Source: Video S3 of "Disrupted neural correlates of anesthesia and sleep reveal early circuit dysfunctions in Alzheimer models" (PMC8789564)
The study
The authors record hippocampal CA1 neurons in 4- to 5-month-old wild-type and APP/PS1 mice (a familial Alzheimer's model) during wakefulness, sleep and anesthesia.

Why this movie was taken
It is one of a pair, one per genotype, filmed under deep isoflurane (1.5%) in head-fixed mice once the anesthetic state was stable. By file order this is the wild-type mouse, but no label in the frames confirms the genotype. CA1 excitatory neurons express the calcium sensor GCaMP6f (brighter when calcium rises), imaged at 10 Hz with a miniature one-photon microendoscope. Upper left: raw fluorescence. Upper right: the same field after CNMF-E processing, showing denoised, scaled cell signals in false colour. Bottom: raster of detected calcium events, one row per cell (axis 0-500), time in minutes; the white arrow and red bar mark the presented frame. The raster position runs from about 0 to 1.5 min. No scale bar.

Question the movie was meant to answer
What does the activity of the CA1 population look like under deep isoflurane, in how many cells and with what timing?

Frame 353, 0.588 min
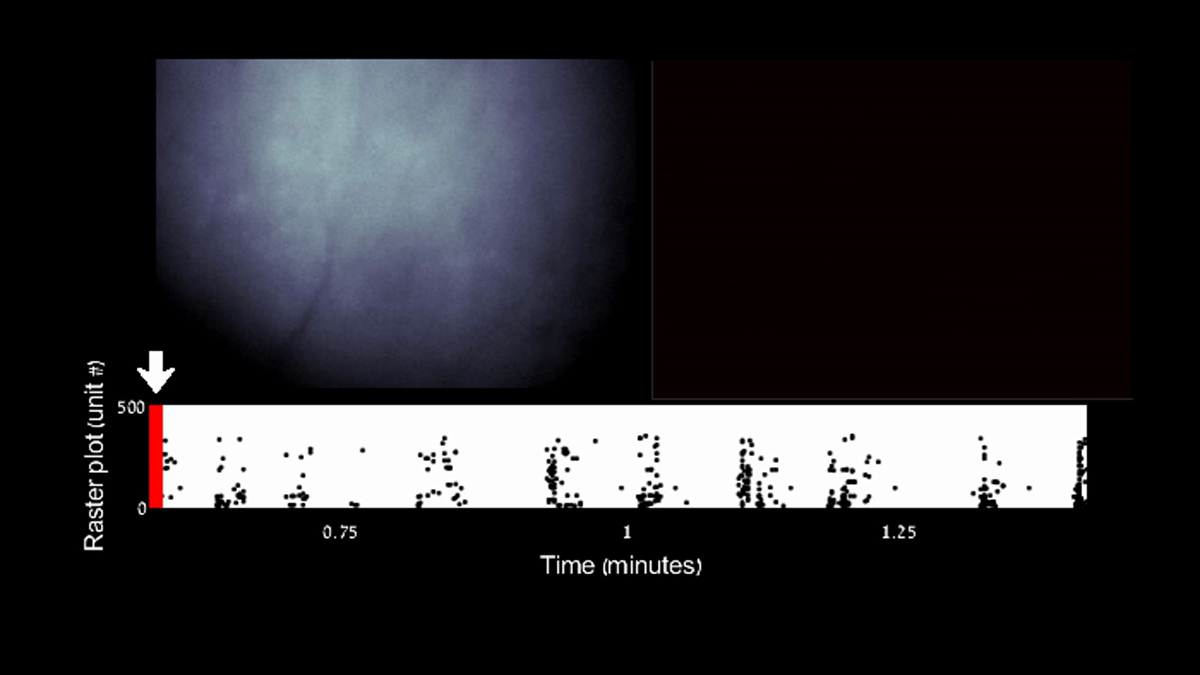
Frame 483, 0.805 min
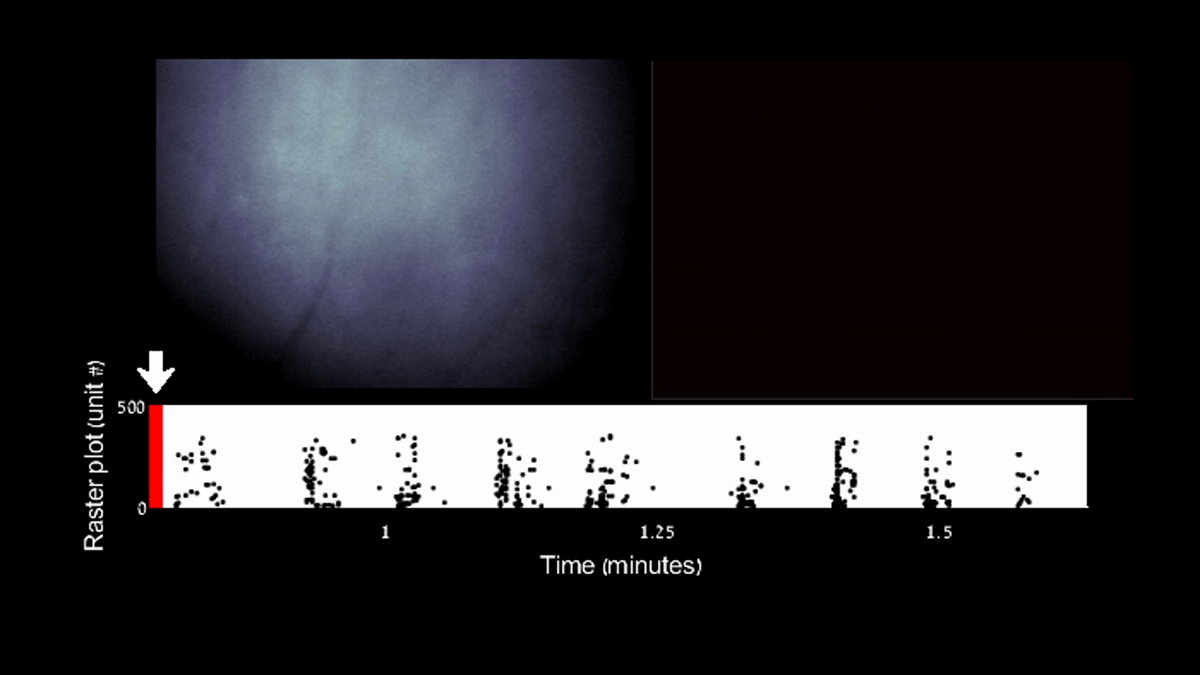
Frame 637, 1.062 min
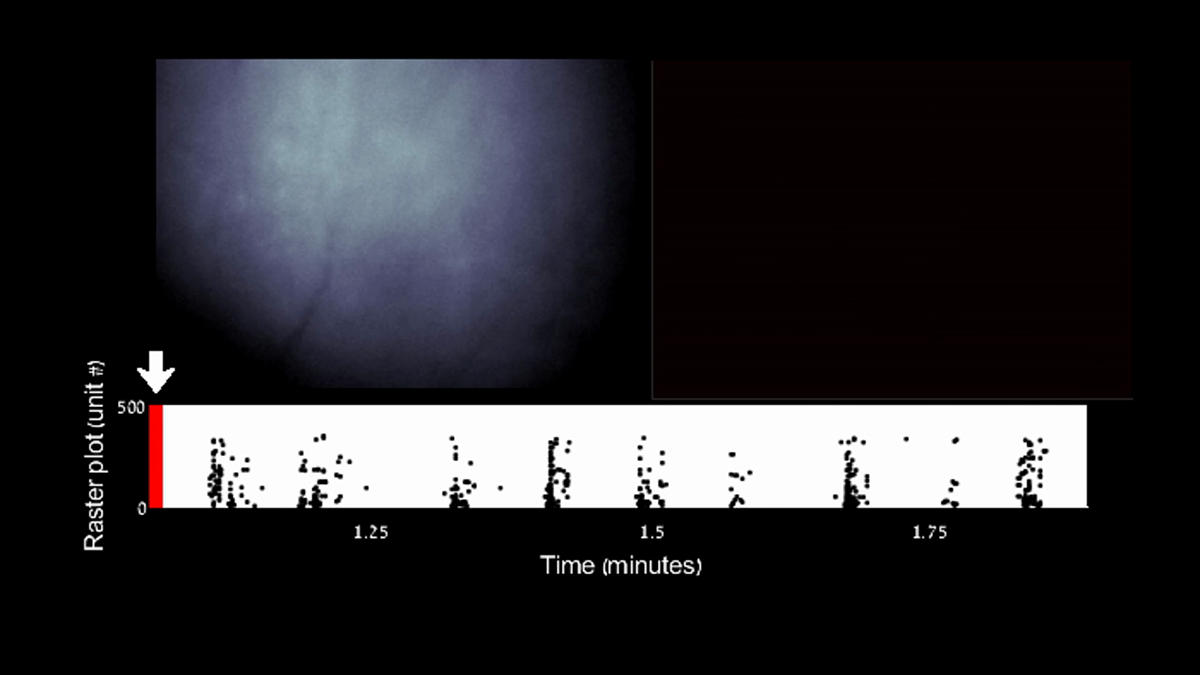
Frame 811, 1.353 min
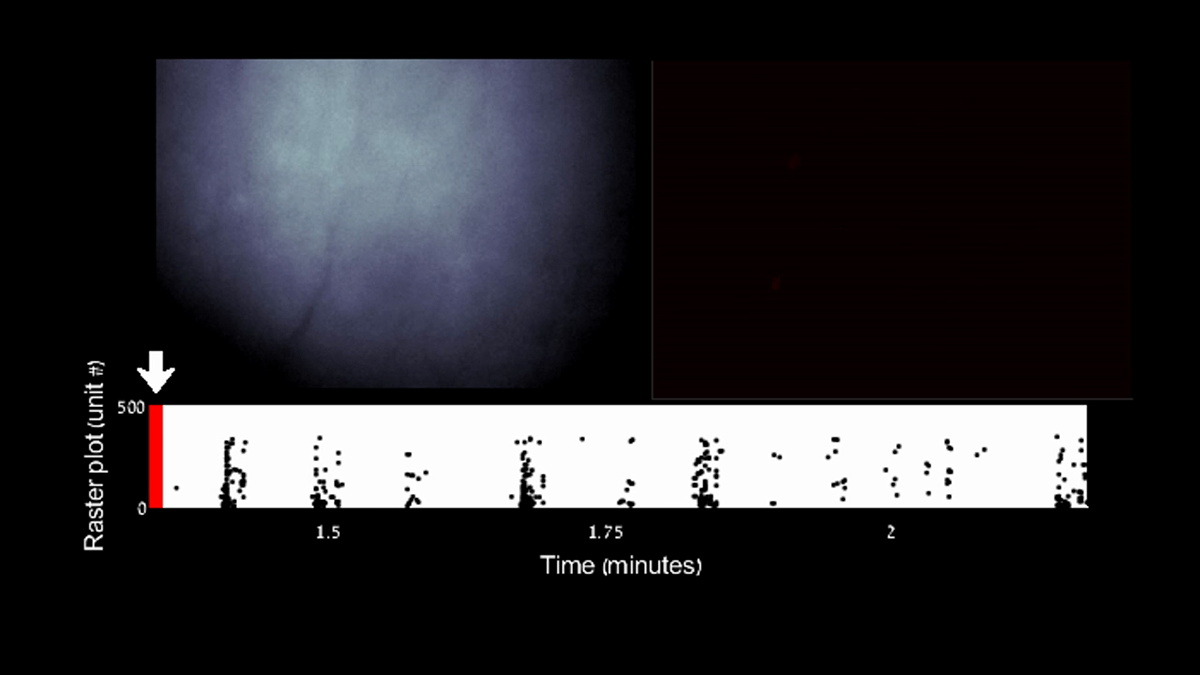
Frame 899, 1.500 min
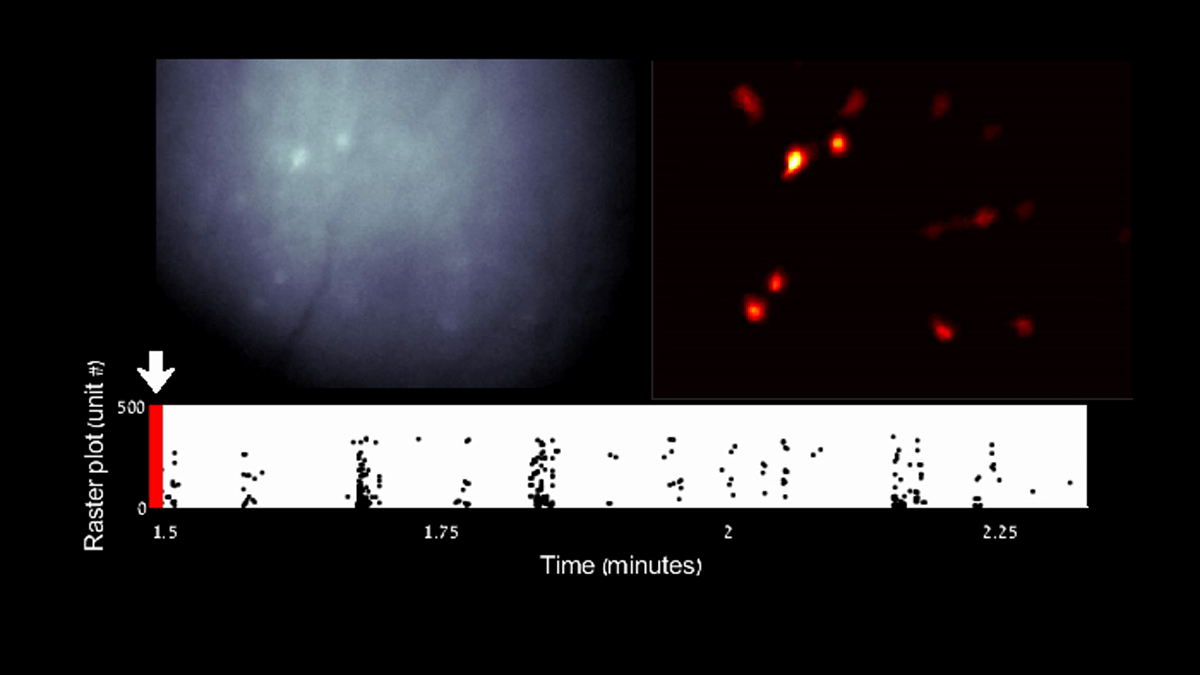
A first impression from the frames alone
One off-beat cell may fire repeatedly in the silent gaps. Most CA1 events fall inside shared volleys, but the few lone raster marks between them are not spread over the rows. Marks near about 0.99, 1.04, 1.15, 1.25 and 1.36 min sit at almost the same height, so they could come from one cell or a few adjacent rows. The notes treated each as an unrelated faint cell interrupting a pause. A repeated soloist would be a neuron that escapes the shared suppression or is released when volley-driven inhibition fades. In other work CA1 contains cells with opposite phase preference to the population, but nothing here identifies such a type. Row matching was done by eye on small thumbnails, and marks from the same cell inside a volley would be hidden in the cluster.

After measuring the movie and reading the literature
One faint unit ignores the shared anesthesia bursts
In one deeply anesthetized mouse whose hippocampal cells nearly all light up together in bursts, 5 of 17 lone events between bursts come from one faint detected unit whose timing looks random relative to the bursts, and whose signal is so close to the noise that it may not be a firing cell at all.

Under deep isoflurane this field, presumably wild-type, fires in shared volleys every few seconds and is otherwise almost silent. The first reader suspected that the lone marks in the silences come from one cell. For the five named marks that is right: all five share one raster height to 0.01 pixel, where neighbouring units differ by about 0.2 pixel, and the same footprint lights in the processed panel in five of five. It is one extracted unit, in one movie.

It stands out. It supplies 5 of 17 isolated marks in 138 s; the other 12 are not its own. Of 292 panel peaks five stand alone: four of this unit's eight, against 1 of 284 others and 1 of 54 other faint peaks. Six of its nine events lie outside volleys, against 1.3% of other activity.

The proposed meaning fails its test. Since 67% of the time lies outside volleys, six of nine is what random timing gives (circular shift P=0.69). There is no phase preference (p=0.23) and no preference for late times after volley onset (p=0.51). Uncoupled fits; escape from suppression or release after volleys is not shown, and cell type and cause are untested.

Whether it is a firing cell is open. Raw contrast at its location rises at the five frames (mean z=1.74, p=0.0015). But a wider window gives 0.76 SD with two of five events near zero, equally large raw peaks occur without events, similarly faint units have higher raw signal, and the extraction used the same pixels. Random timing is also what noise detections would give. Against noise, no comparable faint unit is off-beat. The bright neighbour shows no consistent rise; the motion check is weak because the vertical estimate never left zero. No isolated mark appears on this row from 90 to 138 s.

In the one other testable movie, APP/PS1, ten isolated marks show no repeated height, but its gaps are short. This says nothing about genotype.

The parts of the source paper I read analyse burst size and total activity, not cells between bursts; Fig. 4A shows lone dots without comment. The graphics of Figs S7-S9 were not viewed. The nearest paper opened, PMC13333928, reports suppression-associated ensembles in neocortex under isoflurane. What is left as new is one possibly uncoupled CA1 unit. I put a real weakly coupled cell and noise in one low-signal component at about 45% each. Its raw trace and its awake activity would decide.

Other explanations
1. CNMF-E false positives in one low-signal component (about 45%). For: amplitude 31-42 display units, while 86 of 292 peaks exceed 200; raw signal near noise; random timing; no isolated mark from 90 to 138 s. Against: other faint units are not off-beat (1 of 54); local raw rise above chance. Not settled.
2. Bleed from, or a split of, the bright neighbour 13-14 px away (about 3%). Its raw z at the five frames is 0.42, 1.15, -1.17, -1.94, -0.64: no consistent rise, though one value is above 1.
3. Adjacent rows or different units coinciding (<1%): same y to 0.01 px and same footprint in 5 of 5.
4. Anti-phase cell, escape from shared suppression, or release after volleys (about 3%): 6 of 9 outside is chance; 3 of 9 are inside volleys.
5. Motion, flicker or vessel artefact (about 4%): shifts <=0.05 px and global brightness z -0.6 to -1.4 at those frames. The shift estimate returned exactly zero vertically in all frames, so it may be pinned by fixed pattern and is weak evidence. The footprint lies near the end of a vessel shadow (by eye); blood flow was not tested.

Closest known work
Nearest opened: PMC13333928 (passages): under isoflurane burst suppression in mouse cortex, distinct ensembles prefer bursts or suppressions, the latter weakly connected and asynchronous. Same: cells active in the quiet phase of this anesthetic state. Differs: neocortex, ensembles, ECoG-defined phases. Left as new: only that a single CA1 unit may be uncoupled (not gap-preferring) in this state.
PMC11934222 (opened in passages): a minority of neocortical pairs anticorrelated in NREM, within UP states; cites Valero 2021 on DOWN-state spiking, which a search did not return. Differs: pairs, rat, sleep.
PMC11299216 (opened in passages): CA1 and DG single units under isoflurane; the passages do not describe units in suppression periods.
Not opened, abstract openings only: PMC13171287 (soloists and choristers, macaque V1/V4), the kind this unit would belong to; PMC6450901 (low and high population coupling coexist, rat motor cortex); PMC7835516 (local asynchrony of isoflurane burst suppression, rat neocortex, widefield); PMC8016109 (anesthetics reduce and decorrelate mouse CA1 activity).

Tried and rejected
First scroll estimate of 3.49 px was wrong, corrected to 3.725 by long-lag fits. Raw signal depends on the window: wide, two-frame mean 0.76 SD, p=0.008; smaller disc at the aligned frame z=1.74, p=0.0015. Post-volley or late-phase preference tested and not found. Reading marks inside volleys by template was ambiguous, so volley events were taken from the panel footprint. Only every second frame was decoded, which halves raw sampling. Vertical shift estimate was zero in every frame, so the motion check is weak.

